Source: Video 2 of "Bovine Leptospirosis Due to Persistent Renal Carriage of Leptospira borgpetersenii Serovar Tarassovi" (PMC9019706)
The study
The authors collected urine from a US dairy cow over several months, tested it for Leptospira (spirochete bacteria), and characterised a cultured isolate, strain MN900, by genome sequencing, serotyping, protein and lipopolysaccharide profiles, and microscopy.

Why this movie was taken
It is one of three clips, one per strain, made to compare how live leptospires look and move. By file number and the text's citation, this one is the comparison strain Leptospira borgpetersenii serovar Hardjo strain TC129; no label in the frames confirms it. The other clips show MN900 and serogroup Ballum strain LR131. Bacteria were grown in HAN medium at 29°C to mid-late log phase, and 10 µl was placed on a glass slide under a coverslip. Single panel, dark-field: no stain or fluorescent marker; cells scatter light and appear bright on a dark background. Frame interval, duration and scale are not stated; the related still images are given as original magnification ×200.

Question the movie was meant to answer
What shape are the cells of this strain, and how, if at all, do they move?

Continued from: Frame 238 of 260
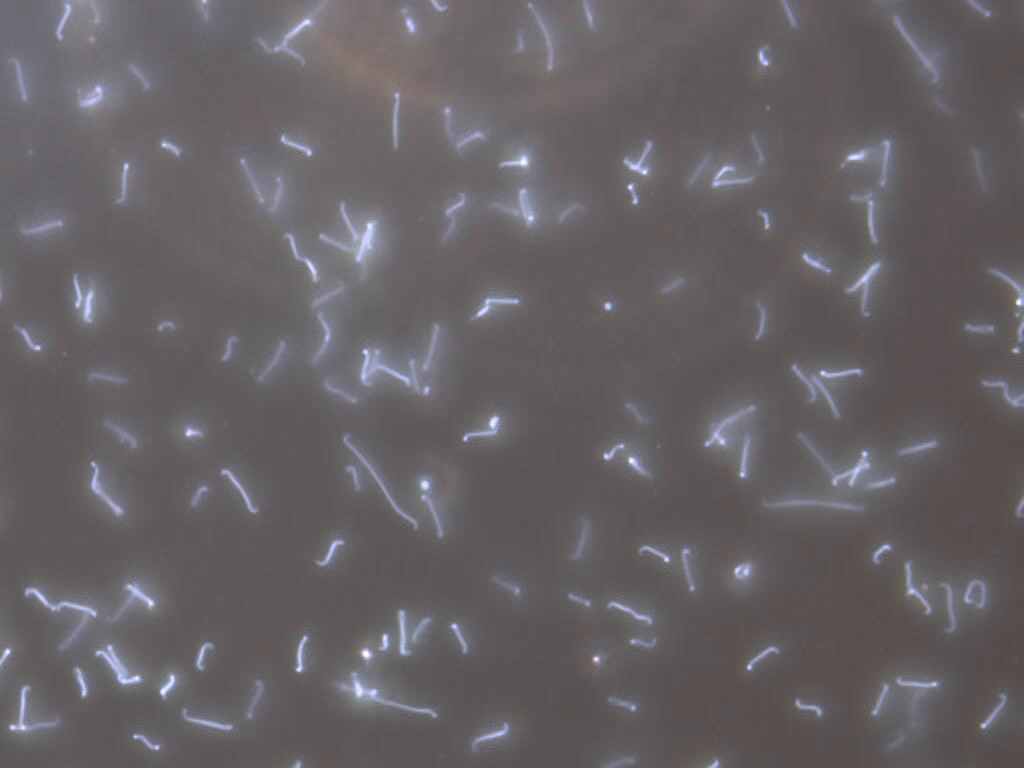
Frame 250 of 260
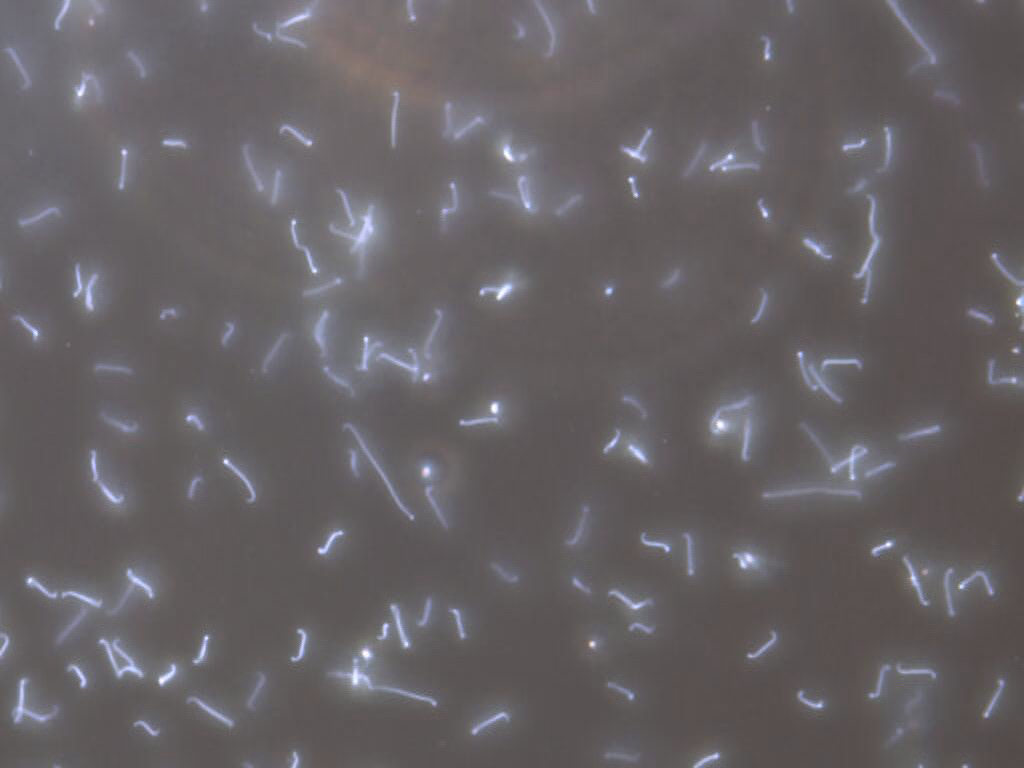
The leptospires keep gyrating without travelling, and the short S-shaped cell below the long filament nearly straightens with bright ends and returns to an S twice over this interval. Both hooks reappear each time, so they are probably persistent bends rolling through depth rather than poles that unbend. Periplasmic flagella plausibly drive this, although a few views per cycle cannot give the rotation rate.

Near the lower-right corner, the ring opens within a few frames into a hook, then a sharp arch, so its ends were not stably joined. Below it, the gap in the L-shaped chain narrows again as a hooked end swings toward its neighbour. Gap width therefore partly follows pole orientation, which weakens my earlier use of it as evidence for separate cells.

Toward the right side, a short vertical body lines up with the branched group below into an apparently continuous wavy filament, while a long zigzag at lower left shows a gap. Such chains remain ambiguous between contact and attachment.

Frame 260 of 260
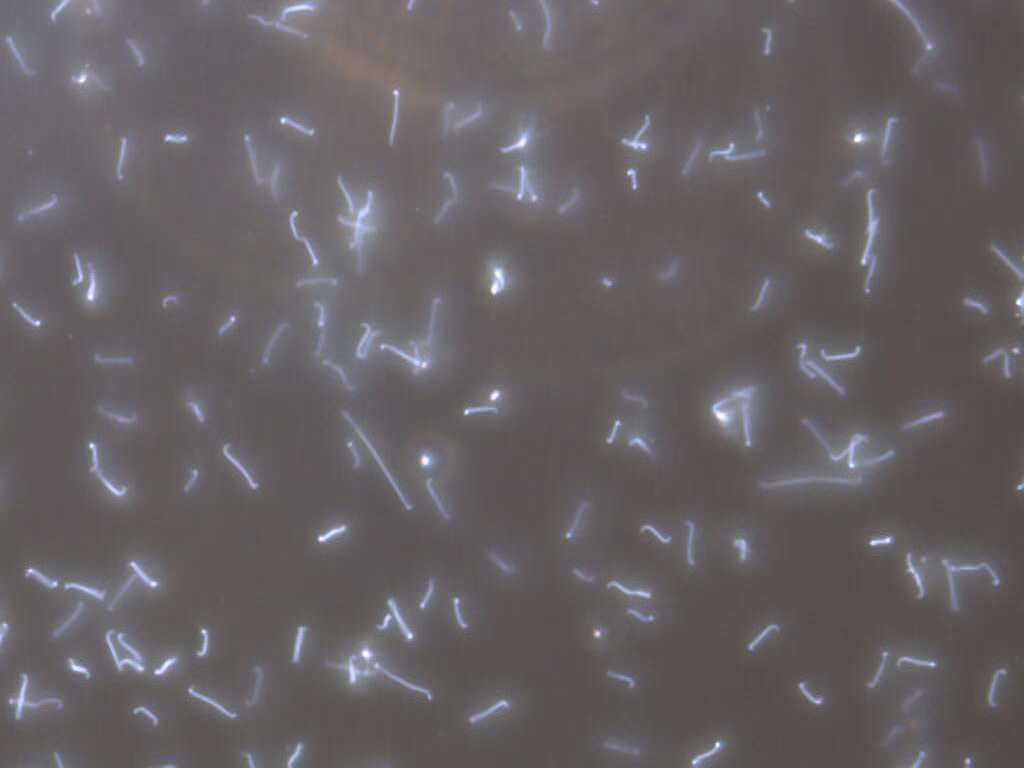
Most leptospires keep gyrating without travelling to the end of the recording, moving only with the shared drift. The exception is the swimmer, now lying across cells of the fan-shaped group above the clump. Relative to the drift it has covered more than three of its own lengths since about frame 25, so its arrival, and not chance overlap alone, made part of this crossed group.

At upper right, a short stepped cell beside an upright neighbour shortens into a bright spot within about five frames and stays that way, so nearly its whole body has probably tipped toward our line of sight. The short S-shaped cell below the long filament straightens with bright ends, regains its S, and straightens again, repeating its roll. The two-armed body once right of the clump, now isolated, goes from a hooked outline through an X to a compact upright form; since it has been followed folding at the same hinge throughout, crossing of its own arms is likelier than a second cell.

Toward the lower right, a hooked cell opens and meets the top of its upright neighbour, where a gap had been; contact or overlap would explain this.

Overall, these are slender, flexible cells with bent ends. Most gyrate with little net thrust, a few swim slowly along their axes, and Brownian turning contributes to an unknown degree.

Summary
Leptospires move by means of periplasmic flagella, one anchored near each pole and enclosed under the outer membrane. In other work, matching ends rotate a cell without net migration, whereas a spiral leading and hooked trailing end propel it [PMC8837006]. Here, most of the slender, hooked cells gyrate to frame 260; no frame interval is given. Individual cells pass between S-like, C-like and nearly straight outlines within a few frames (19–48, 203–260), and hooks alternate with bright dots as bent ends turn through depth (88–103, 163–178). Longer, hinged bodies repeatedly fold and reopen (100–260).

A few cells also swim. The clearest, left of the crossed pair, advances along its own axis with its hooked end trailing from about frame 25, meets a hinged cell (142–148), slides past it (172–218) and enters the fan-shaped group by 255, more than three cell lengths relative to its neighbours. A blurred cell above the right-hand cluster moves about one length from its partner (10–58). The shared drift totals about five short-cell lengths by frame 260 and carries an apparently inert round particle too. Cells drift at different rates, which suits sheared fluid flow better than slide movement.

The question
The movie answers much of it. Shape is clear at this magnification: mostly short, slender, flexible cells with one or both ends hooked, plus a few longer filaments or chains (frames 1, 75, 139, 202). The fine coil is not resolved. Movement is mainly gyration and turning through depth, with slow travel along the body axis in a minority. Over 40 frames, cells shift about twice as far lengthwise as sideways relative to their fellows; across the flow, the lengthwise-to-sideways ratio is 2.7 (95% range 1.9–3.6), above the roughly 1.4 expected for a passive slender rod. Flagellar drive is therefore likely, though flagella are not seen, there is no time scale and no defined non-motile control.

By file order, the companion clip of MN900 shows longer, mostly straight cells without hooks that hold their outlines over tens of frames; its ratio, about 1.3 (0.6–2.2), does not exceed the passive value. A flagellar-motor mutant of *L. interrogans* was likewise straight, long and non-translating [PMC4820103]. The third clip shows short hooked cells moving lengthwise much as here. No label confirms any strain.

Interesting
First, vigorous turning yields little travel in most cells. Their two ends may turn symmetrically, or thin liquid may give poor traction. The main swimmer gains speed as its leading end loses its wide hook, while its trailing end stays hooked (frames 20–48), which suits the first idea. Confidence is moderate. High-speed imaging of both poles, in liquid and methylcellulose and beside flagellar mutants, would test it.

Second, some long bodies bend repeatedly at one place (right of the clump, frames 100–260), suggesting sister cells joined at a flexible division site. Confidence is low to moderate, because contact mimics a chain: the swimmer and hinged cell look continuous at 150–170 but separate by 220, and the long lower filament looks continuous with its neighbour at about 108–140 but not before or after. Membrane dye with three-dimensional imaging, or cryo-electron tomography, could show whether the envelope is shared.

Third, cells gather in crossed or branched groups (frames 1, 202, 260), and at least one gained a member by swimming. Whether adhesion then holds them is uncertain, because crowding also produces overlaps and the swimmer left its first contact. Measuring contact lifetimes at several dilutions, against simulated chance encounters, would test it.

